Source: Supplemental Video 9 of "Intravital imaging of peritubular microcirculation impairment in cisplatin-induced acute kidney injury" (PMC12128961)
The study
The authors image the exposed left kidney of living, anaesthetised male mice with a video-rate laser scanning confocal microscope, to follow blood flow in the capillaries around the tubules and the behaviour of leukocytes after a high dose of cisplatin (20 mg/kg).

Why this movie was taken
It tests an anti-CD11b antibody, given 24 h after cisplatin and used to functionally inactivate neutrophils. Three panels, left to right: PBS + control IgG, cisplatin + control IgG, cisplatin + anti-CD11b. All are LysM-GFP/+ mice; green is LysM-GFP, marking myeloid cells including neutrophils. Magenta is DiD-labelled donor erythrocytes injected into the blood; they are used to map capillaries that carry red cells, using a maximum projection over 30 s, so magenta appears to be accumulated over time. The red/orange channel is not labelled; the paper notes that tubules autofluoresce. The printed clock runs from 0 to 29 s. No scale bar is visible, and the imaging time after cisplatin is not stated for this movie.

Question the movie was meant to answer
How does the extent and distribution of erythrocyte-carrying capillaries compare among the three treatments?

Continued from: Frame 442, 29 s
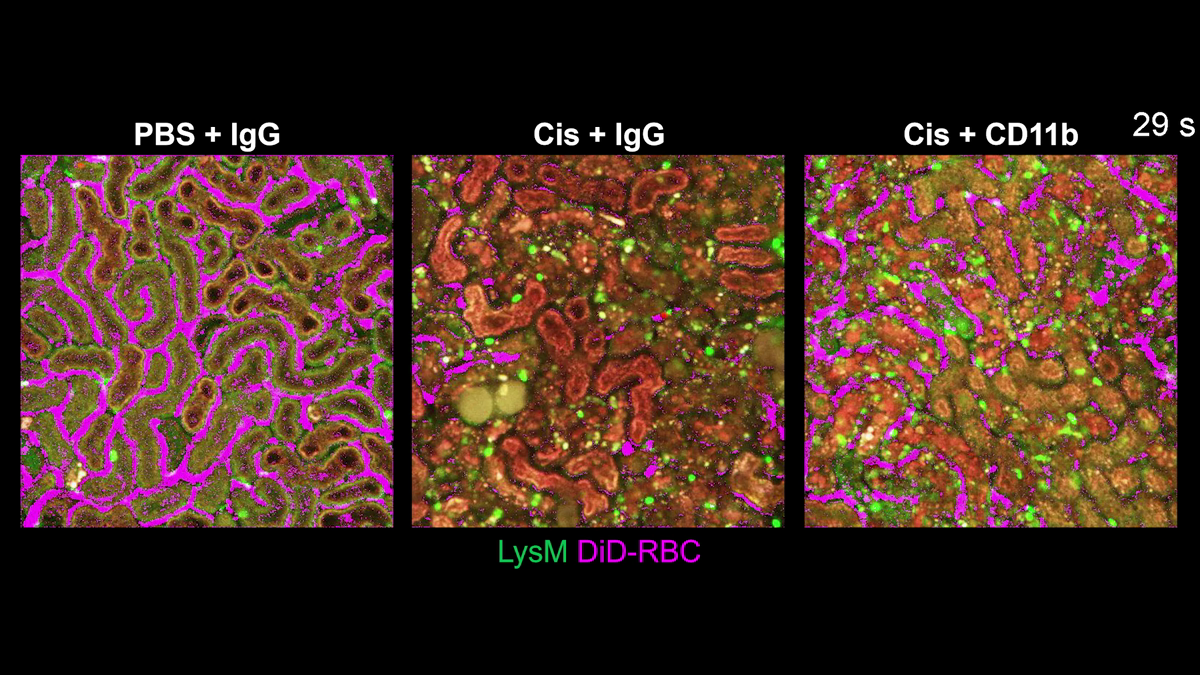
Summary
Peritubular capillaries supply the cortical tubules and carry reabsorbed fluid away. A capillary enters this map only when a DiD erythrocyte crosses it, and its mark then persists. The map is refreshed once per second, so nothing faster can be timed. In the control, labelled cells outlined about a quarter of the final network by 1 s and four-fifths by 11 s. Later cells mostly filled gaps, as expected when they sample vessels that are already open.

Cisplatin + IgG gained a short right-edge segment at 4–7 s, a curved left-edge segment from about 9 s, a straight capillary at 21 s and neighbouring left-edge branches by 25 s. Anti-CD11b gained its first tracks at 4 s and many by 7 s, a fork and a long curve by about 15 s, and a side branch at 29 s, while its compact lower-right tubules stayed sparsely supplied. LysM-GFP cells were two to three times as numerous with anti-CD11b as in either other field. The tissue and LysM-GFP picture appears to be a still beneath the map, so this movie cannot show whether those cells were arrested. Blocking CD11b may ease obstruction without removing them, but no plugging or release is seen. The paper's own caption to another movie says that neutrophil infiltration in tubules does not impede nearby flow, so a simple local plug is not the only reading.

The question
Erythrocyte-carrying capillaries are most extensive in PBS + IgG, intermediate in cisplatin + anti-CD11b and scarcest in cisplatin + IgG. The 29 s frame shows this best, with about 20%, 11% and 2.5% of each field marked: near-continuous in the control, wide but regional with anti-CD11b, and mainly small patches at the two sides with IgG. The order is already visible at 7 s and holds throughout. The first 3 s cannot rank the cisplatin groups, because anti-CD11b accumulation probably started only at 4 s. That delay works against the antibody field, so it does not explain its advantage over IgG.

The movie answers clearly for these three fields, but only partly for the treatments. Each is one field, and labelled-cell numbers may differ. Coverage measures neither speed nor flow rate. The paper's plasma-dextran movie gives the same order in other fields: dextran reaches half its peak area at about 7 s in the control, 11 s with anti-CD11b and 15 s with IgG, and covers least with IgG.

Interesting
1. Well-outlined, strongly autofluorescent tubules persist amid debris in cisplatin + IgG, yet the slits beside them are as poorly marked as those elsewhere. They may be early proximal (S1) segments: in the paper's two-dextran movie, similar tubules at 96 h are the ones that eventually fill with small dextran, in the phase labelled S1. That makes distal segments less likely, though segment identity is not tested here. Intact epithelium beside unmarked capillaries would mean that tubule breakdown alone does not set local red-cell supply. Segment markers in the same field would test this.

2. With anti-CD11b, compact lower-right tubules stay poorly supplied although few LysM-GFP cells sit among them. Swollen epithelium, upstream constriction or vessels outside the focal plane could contribute. I am moderately sure of the pattern, not its cause. Z-stacks, capillary diameters and longer recordings with a plasma dye could separate these.

3. Adjacent cisplatin + IgG branches stay unmarked for about 20 s, then fill within seconds. Intermittent entry from a shared feeder is possible, but chance passages of rare labelled cells are equally plausible. Unprojected video of the same branches, with labelled-cell counts and a plasma dye, would test this.

